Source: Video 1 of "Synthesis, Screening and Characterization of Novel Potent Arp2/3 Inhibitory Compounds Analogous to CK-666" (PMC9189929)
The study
CK-666 is a widely used inhibitor of the Arp2/3 complex, which makes the branched actin networks that drive lamellipodia. The authors test 74 compounds built on the same chemical scaffold in cell, embryo and purified-protein assays.

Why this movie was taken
It is a scratch-wound assay used to look at cell migration directly. Confluent B16-F1 mouse melanoma cells on laminin were scratched with a pipette tip, detached cells were washed away, and medium with compound was added. Six panels, all at 100 µM. Top row, left to right: CK-689 (labelled 689, inactive control), analog 59, analog 15. Bottom row: CK-666 (labelled 666, reference inhibitor), analog 69, analog 71. Phase contrast, 10X objective, no fluorescent marker; the cell-free band in each panel is the wound. One frame every 30 min, clock at top right (hours:minutes) from 00:00 to 18:00. Scale bar 100 µm.

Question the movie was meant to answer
How do cells at the wound and in the surrounding layer behave over time with each compound, in movement, shape and attachment, compared with the two reference compounds?

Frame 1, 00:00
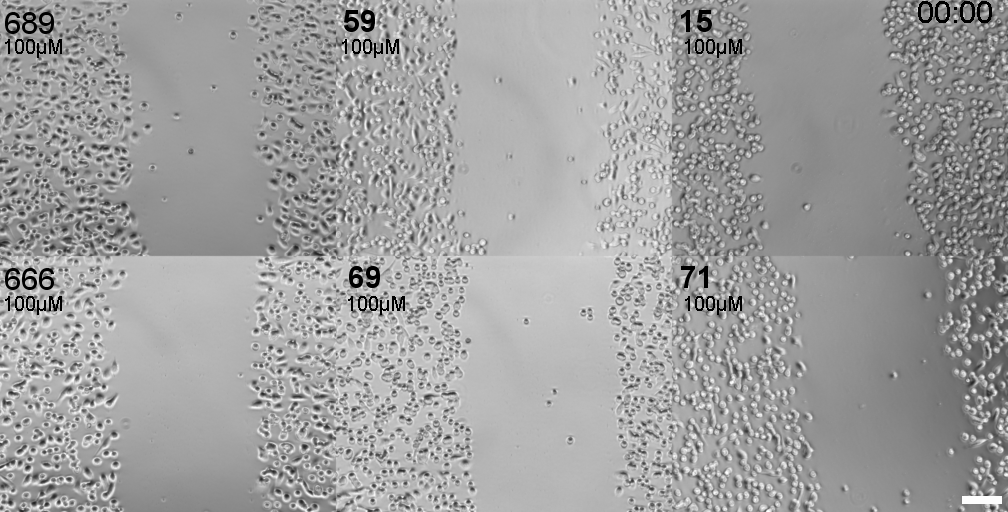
B16-F1 melanoma cells on laminin normally migrate by extending lamellipodia, thin sheets pushed forward by branched actin that the Arp2/3 complex nucleates. Integrins anchor the sheet to laminin, and myosin contraction brings the cell body along. These cells form few stable junctions, so the wound should fill by individual cells crawling into free space, with division adding to the numbers over 18 hours. CK-666 holds Arp2/3 in its inactive state, though complexes built with the ArpC1B subunit resist it (PMC11316031); the experiment asks whether the analogs slow migration in the same way, do nothing, like CK-689, or harm shape and adhesion by other routes.

At the start all six wounds are open, roughly 300 to 400 µm wide, with only a few stranded round cells inside, and no margin has yet sent cells in. The layers are crowds of separate cells rather than continuous sheets, and in every panel, including the inactive control CK-689, most cells are rounded and poorly spread. Somewhat more elongated cells remain in the left layer of 59, and a few spindles in CK-666 and 71. Because the control is as round as the rest, the stress of scratching, washing and medium change is the simplest explanation, although a fast compound effect on top of it cannot be excluded from one frame. Lamellipodia are too thin to judge at this magnification. Density and wound width also differ, so each panel is best compared with its own start.

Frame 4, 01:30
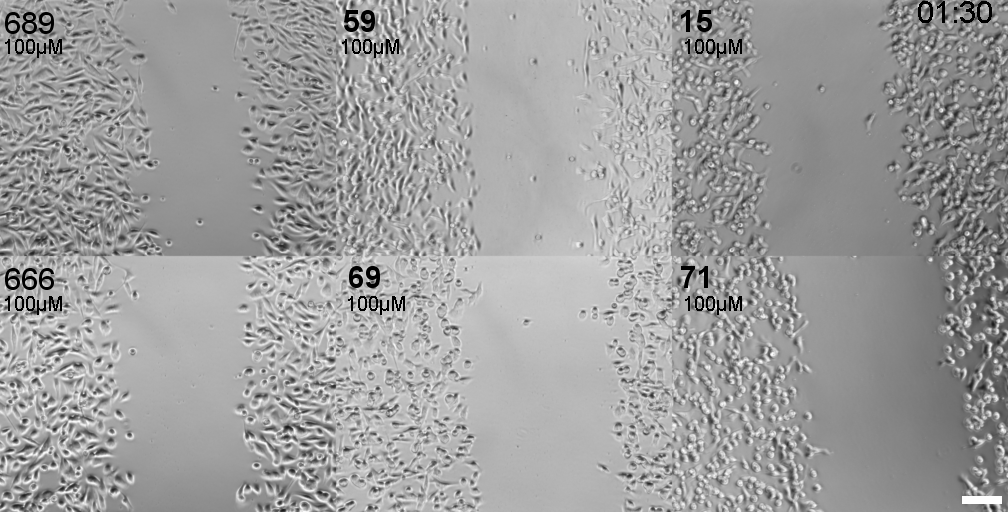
The cells are first re-spreading on laminin, and migration has barely begun. With CK-689, 59 and CK-666, most cells become elongated and flattened within the first 30 to 60 minutes, and their margins creep in by only about 20 to 30 µm per side. That is less than the length of one spread cell, so much of it may be cells stretching out rather than crawling. With 15 and 69, spreading is slower and less complete: spindle or flat cells appear, but many stay round and the margins hardly move. Cells in 71 also stay largely round, with a few spindles at the margins reaching into the wound.

The control recovers from the same rounded start, so much of the initial rounding was reversible stress from scratching, washing and medium change, not lasting toxicity. Integrins are probably re-engaging laminin as actin pushes the cell edge outward. CK-666 cells spread too, so spreading here does not separate the inhibitor from its control; formin-driven actin could support it, and fibroblasts that lose Arp3 even spread more, with more FMNL2/3 formin (PMC7882613). The lag with 15, 69 and 71 now looks less like a rounder start, since CK-689 began just as round, and more like weakened adhesion or actin assembly. Wound closure cannot yet be ranked.

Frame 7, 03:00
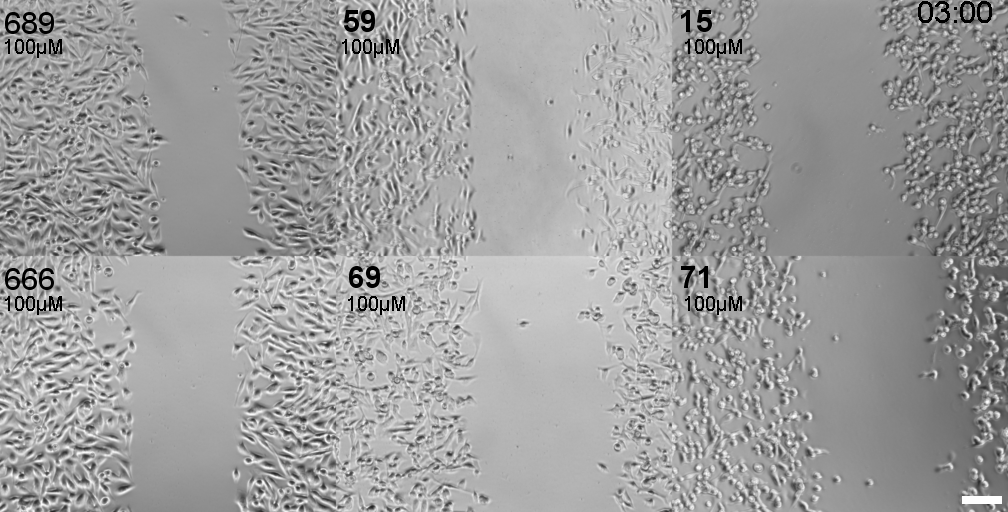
The six populations now diverge in attachment more than in wound closure. With CK-689, elongated cells crowd the margins, which advance only about 10 to 40 µm in 90 minutes. CK-666 cells keep flattening and lengthening, several reaching into the wound, but their margins advance about as little, so Arp2/3 inhibition cannot yet be read from closure. Cells in 59 stay elongated and shift about, opening and closing gaps in the layer. Cells in 69 continue to spread into spindle and flat forms, so this lag looks like slow recovery.

Cells in 15 start to go the other way: many that had begun to spread shorten again and gather into clumps and chains with gaps between them, some still trailing long tails. Cells in 71 are mixed. Many are round and the margins become ragged, yet spindles persist in the layer, and one cell that left the right margin crawls about 75 µm into the wound between 01:00 and 03:00, so some of these cells can still grip and move. In 15, a late loss of spreading argues against scratch stress alone, and probably reflects weakened integrin adhesion or increased contractility; toxicity is also possible. Rounding alone does not implicate Arp2/3, since CK-666 cells remain spread.

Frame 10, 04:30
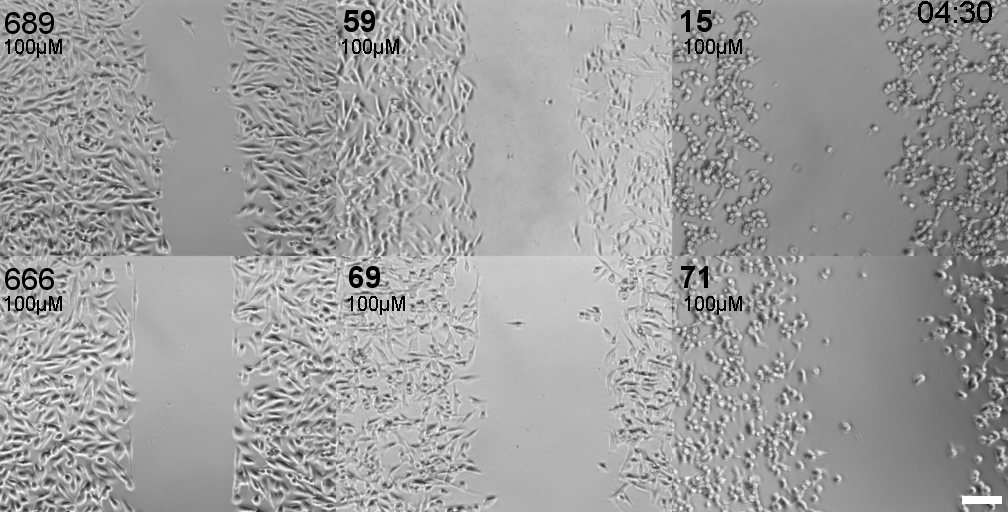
Attachment and wound entry are now separating as two different problems. CK-666 cells remain well spread, but they barely enter the wound. At the left margin, a cell that had pointed into the gap at 03:00 now lies as a long spindle along its edge, so the reaching forms noted earlier did not become advance. CK-689 margins gain only about 10 to 25 µm in places, too little to rank the two. Turning along the edge would fit poor lamellipodial protrusion, though neighbour contact could also cause it. Cells in 59 likewise stay long and attached, with little net entry.

In 69, spreading continues: a rounded cell stranded in the wound becomes a spindle, supporting slow recovery and showing that it can still grip laminin. Cells in 15 and 71 lose more of their spread form. Those in 15 cluster around widening gaps. In 71, the cell that had crawled out from the right margin draws in its processes from 03:30 and is almost round by 04:30, in nearly the same place, so a cell that had been migrating stops and rounds while still attached. Other loose round cells in both wounds change place between frames and are more likely detached. Weakened adhesion or excess contractility remains plausible; death cannot be judged from shape alone.

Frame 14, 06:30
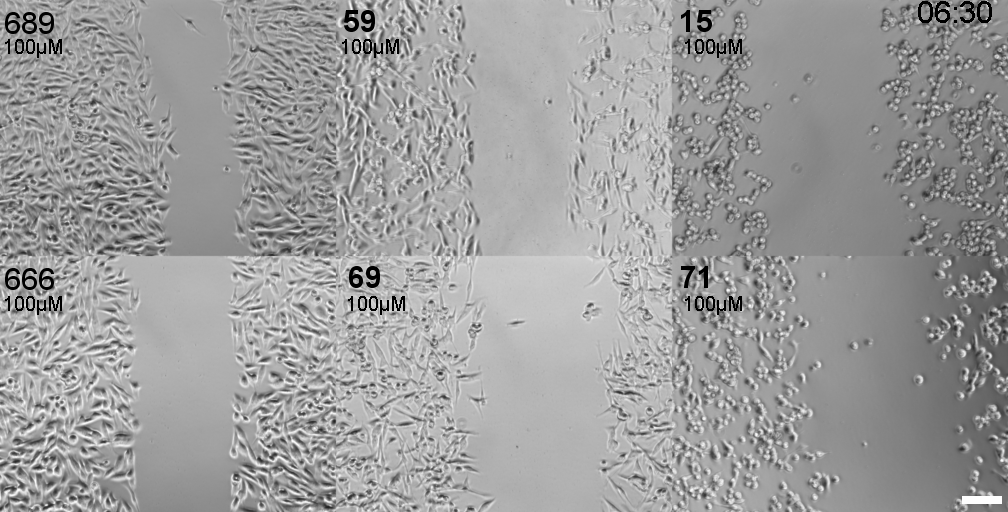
The Arp2/3 question is only starting to show in the wounds: CK-689 cells gain ground while CK-666 cells mostly move without getting anywhere. The CK-689 left margin bulges forward by about 15 to 30 µm in places, against about 10 µm with CK-666. This small lead is expected if CK-666 limits lamellipodia, but crowding could also help push the denser CK-689 layer outward. CK-666 cells are not frozen: they keep changing shape and neighbours, and points that reach into the wound withdraw or turn along its edge. Without sustained branched-actin protrusion, such movement probably lacks persistence.

Cells in 69 grow longer and some project from the margin, yet the stranded spindle stays almost in place. A spindle stranded in the CK-689 wound does the same, so a lone cell that grips laminin without crawling is no sign of Arp2/3 inhibition; cells may need neighbours or a margin to move persistently. The 59 layer looks looser, with more gaps, and its margins hardly advance. Cells in 15 and 71 remain mostly round. Loose cells appear, vanish or change place in both wounds between frames while others stay put, supporting detachment and drift rather than directed migration.

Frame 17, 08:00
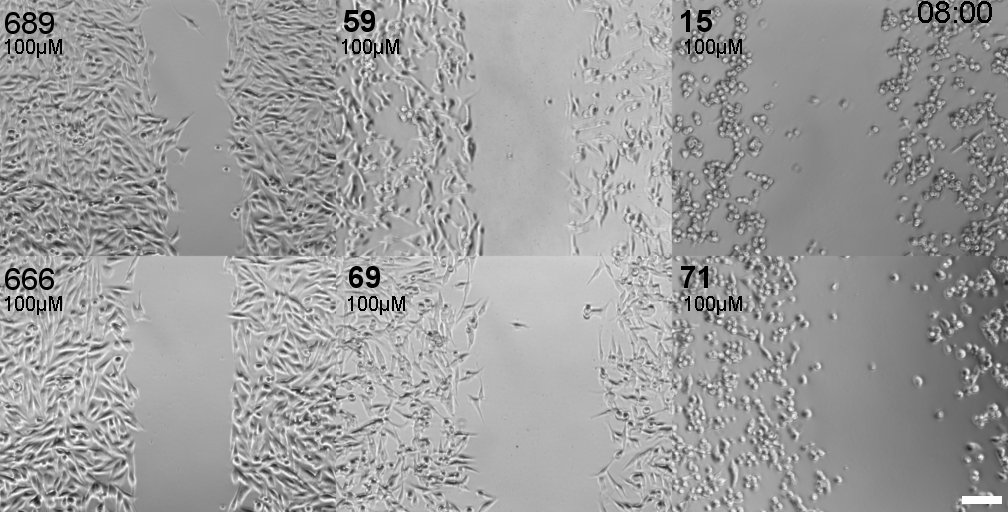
CK-689 cells now leave the margin one by one, the crawling expected of melanoma cells with few stable junctions. From the left margin, several pointed cells project about 20 to 30 µm farther into the wound. Crowding alone would more likely push out a broad front, so active protrusion probably contributes.

CK-666 cells spend their movement inside the layer. The gaps behind the right margin fill as cells rearrange, yet neither margin clearly advances. One forked cell at the left edge holds almost the same place for 90 minutes, reaching out without carrying its body forward. That fits protrusions without a sustained lamellipodium, though a firmly stuck rear could also hold it.

Cells in 59 gather into strands as a large hole opens in the left layer, and some on the right are shorter and rounder; weaker adhesion or stronger contraction could explain both. Cells in 69 stay spread, and the stranded spindle barely moves. Cells in 15 and 71 remain round, with loose cells still shifting in the wounds and no directed entry.

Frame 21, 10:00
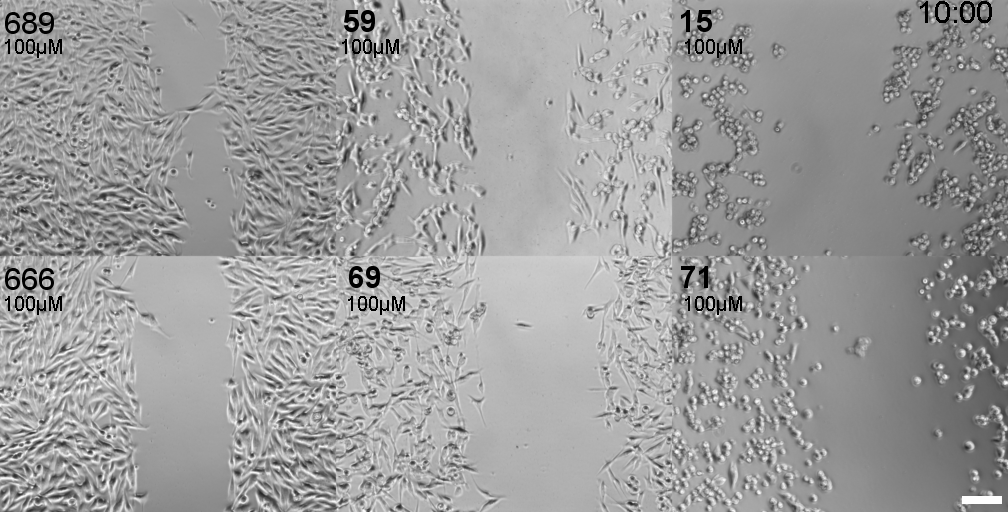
CK-689 cells have now crossed the wound. The pointed cells that led from the left margin keep moving the same way, and by 10:00 a slender chain of elongated cells links the two sides, while the lower left margin gains about 30 µm. Such persistence is expected when branched actin can keep renewing the leading edge, though division and crowding may contribute.

CK-666 margins creep by only about 5 to 10 µm per side over most of their length. One cell where the forked cell sat now reaches obliquely into the gap with its body following, so a permanently stuck rear looks less likely. Protrusion is still possible, but few cells convert it into wound entry.

Cells in 59 increasingly round up and pull together into clumps and strands, widening the holes, which probably reflects contraction or weakening grip on laminin. Cells in 69 stay thin and spread, and the stranded spindle still barely moves. In 15 and 71, whole clumps appear in the wound between frames, too abruptly for crawling; these cells apparently hold each other better than laminin.

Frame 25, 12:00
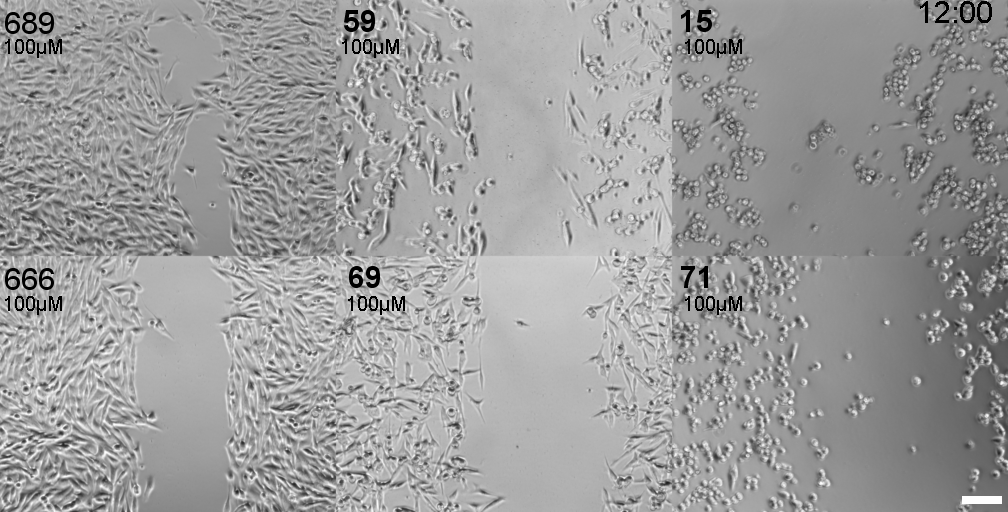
CK-689 cells lose and then rebuild much of their bridge. Around 10:30 to 11:00 the cell at its middle moves back toward the right margin and only fine processes still span the gap. By 11:30 to 12:00 elongated cells from both margins crowd in and make a broader connection, dividing the remaining wound into upper and lower pockets, and single cells enter the upper one. Contact between the sides is therefore renewed by new arrivals rather than simply held, as expected where many cells can keep protruding with Arp2/3 active.

CK-666 cells advance slowly and locally. The oblique cell that seemed to bring its body forward is almost where it was, but a few pointed cells now reach about 35 to 40 µm farther from the lower left margin, and the upper right margin edges forward, so the wound narrows by about 20 µm. Protrusions form and some ground is gained, but probably not through lasting lamellipodia.

Cells in 59 keep breaking up into shorter strands and round groups, though spindles persist along the right margin, so loss of attachment is uneven. Cells in 69 stay spread with little net entry.

In 15, a clump appears in the wound by 11:30 and one lies about 140 µm away at 12:00, too far to have crawled, whether carried or newly arrived. In 71, another clump appears, but one lone round cell stays put throughout, so rounding does not always mean release.

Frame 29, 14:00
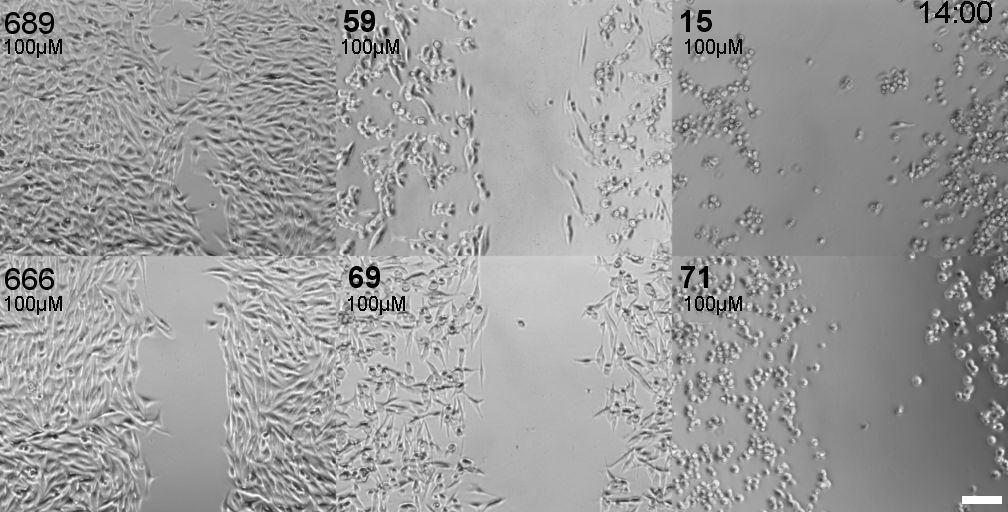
CK-689 cells are finishing closure by filling in around their bridge. More elongated cells crowd into the upper pocket, and the lower one narrows and loses about 60 to 70 µm from its top. This fits lasting Arp2/3-driven protrusion, though division could add cells. CK-666 cells narrow their wound by only about 15 µm in these two hours. The pointed cells at the lower left become a small, lasting bulge of several cells, and at the upper right margin two cells step forward, one of them coming free by 14:00. Reaching cells can therefore recruit followers, but only in patches, while most of the margin stays in place.

In 15, attachment fails on a large scale. Clumps flood the wound around 13:00 and most are gone by 13:30 to 14:00, while the lower left layer becomes sparse, so cells are probably lifting off and drifting. One spindle near the right margin holds its place throughout, as does a nearby clump, so grip is not lost uniformly. In 71, loose clumps come and go while the lone round cell still stays put.

Cells in 59 become rounder, except for spindles along the margins. In 69, the layer stays spread, but the stranded spindle rounds up in place; division, weakening grip or death could explain that.

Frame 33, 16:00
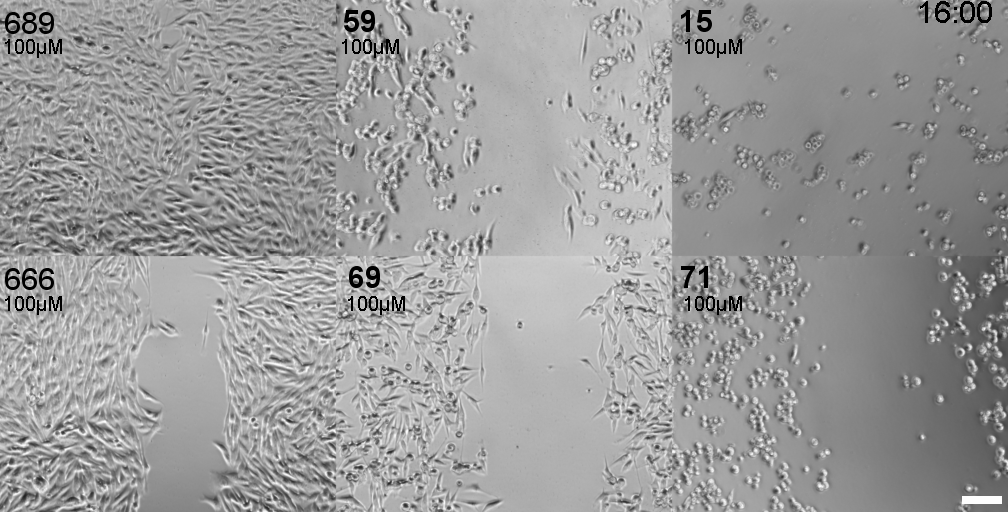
CK-689 cells all but complete closure. Elongated cells fill most of the lower pocket between about 14:00 and 15:30, leaving only a thin slit there and a small gap near the top at 16:00. Lasting Arp2/3-driven protrusion, with some division, would produce this. CK-666 cells still leave about half of their starting wound width open after the same 16 hours. The cell that came free of the upper right margin is now a lone spindle lying parallel to it, and no front follows it. At the lower left the bulge of pointed cells persists without growing much, so advance stays local and slow.

In 15, detachment reaches the dense right layer, which thins stepwise and is largely gone by 16:00 as clumps pass through the wound. The cells probably lose laminin faster than each other. The spindle near that margin still holds on. In 71, most round cells remain, including the lone one, so its adhesion defect looks milder.

Cells in 59 continue to round and clump, though right-margin spindles persist. In 69, the layer stays spread, but the stranded cell is still round after two hours, making ordinary division less likely than lost grip, death or mitotic arrest.

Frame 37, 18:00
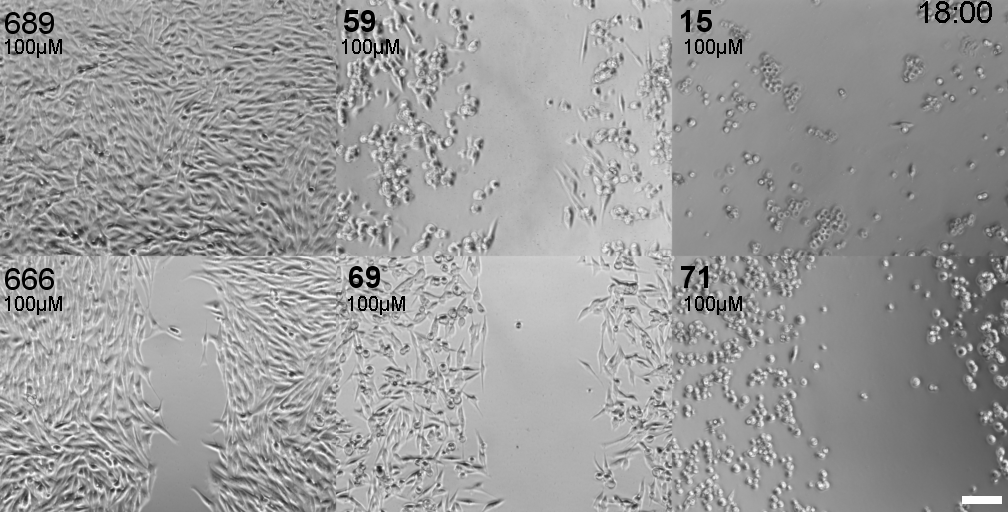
CK-689 cells seal the last gaps and end as a continuous, crowded layer, so their migration and adhesion stay competent throughout. CK-666 cells remain long and attached and keep creeping: the wound narrows by another 30 µm or so, mainly as the right margin moves up behind its pointed cells, yet about 40% of the starting width is still open at 18 hours. Slow, incomplete closure by attached cells is the outcome expected when Arp2/3 is inhibited but other actin assembly, residual Arp2/3 activity or crowding can still move the margin.

Cells in 69 resemble CK-666 most in shape, but they enter less: the layer stays spread and only about a fifth of the starting width has closed, though its lower density could also slow closure. The stranded cell remains round.

In 15, drifting clumps rearrange every 30 minutes. On the left, one spindle seen at 16:30 is replaced by a round cell by 17:00, and a neighbouring spindle is lost between 17:30 and 18:00, suggesting grip is still failing, although drifting clumps may hide cells. The right-margin spindle persists. Cells in 71 stay mostly round but in place; those in 59 stay clumped beside persistent spindles. Their open wounds therefore reflect adhesion, contractility or toxicity effects, and cannot by themselves show Arp2/3 inhibition.

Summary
B16-F1 cells close a wound by crawling on laminin, which needs both branched-actin protrusion and integrin grip. All six populations start mostly rounded after the scratch. CK-689 cells spread within the first hour, send pointed cells into the wound by 08:00, bridge it by 10:00, partly lose and rebuild that bridge by 12:00, and close it between 16:00 and 18:00. Their starting layer was somewhat denser, and division probably helped. CK-666 cells spread about as well, and their wound narrows from about 350 to 260 µm by 04:30, not far behind the control. From 04:30 to 14:00 it narrows at about 8 µm per hour, half the control's rate of about 16, and reaches about 140 µm at 18:00, so roughly 60% of its width closes. Cells in 69 recover slowly, then stay spread; about a fifth of their wound closes. Cells in 59 spread and narrow their wound early, from about 360 to 250 µm by 08:00, then stop as they increasingly round and clump. Cells in 15 spread partly by 01:30, round and cluster from 03:00, and leave the dish in clumps from about 13:00 to the end. Cells in 71 stay mostly round and largely in place; one crawls out by 03:00 and then rounds up where it stopped.

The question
The movie answers the question clearly for shape and attachment, but only partly for migration. CK-689 cells stay attached and close the wound; CK-666 cells stay attached but slow (08:00, 14:00, 18:00). Analog 69 is closest to CK-666 in cell shape and closes even less, although its layer is sparser. Analogs 59, 15 and 71 differ from both references: 59 fails late (08:00 to 18:00), 15 loses most of its cells (14:00, 18:00), and 71 keeps cells rounded throughout most of the movie (04:30 onward). Their open wounds cannot be read as Arp2/3 inhibition. Lone stranded cells are no guide either: a spindle in the CK-689 wound sits as still as the one in 69. There is one field per compound, unequal density and no actin or death marker.

The paper's companion movie, with analogs at 25 µM, helps. There 15 and 69 stay spread and their wounds narrow, 59 narrows its wound before its layer opens into strands, and 71 still rounds and clumps by 12:00. Rounding in 15 is therefore dose dependent, while 71 harms attachment even at the lower dose. In that movie CK-666 at 100 µM again slows closure, though the wound nearly closes, so the size of its effect varies between fields.

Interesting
Cells in 59 lose spreading late and unevenly: the interior rounds while margin spindles persist to 18:00. Slow toxicity, or contraction in which neighbours pull each other loose, could explain this. The pattern is clear; its cause is a guess. Washout, a viability dye and myosin inhibition at sparse and dense plating would help.

Cells in 15 leave as clumps, so their mutual adhesion apparently outlasts their grip on laminin. I am fairly confident of the detachment, less so of its mechanism, since dying cells can also stick together. Viability staining, integrin activation with manganese, calcium removal and treatment of Arp2/3-deficient cells would separate adhesion, death and off-target effects.

CK-666 cells never stop closing the wound. Arp2/3 complexes containing ArpC1B resist CK-666 (PMC11316031), so residual branched actin, formins or crowding could drive the creep; comparing CK-666 with ArpC1B loss, and blocking division, would tell them apart. The CK-666 layer also becomes crowded by 18:00 while 69 stays sparse, so 69 may slow division. This is tentative, because starting density and spreading differ. Matched seeding, nuclear counts and EdU labelling would test it.

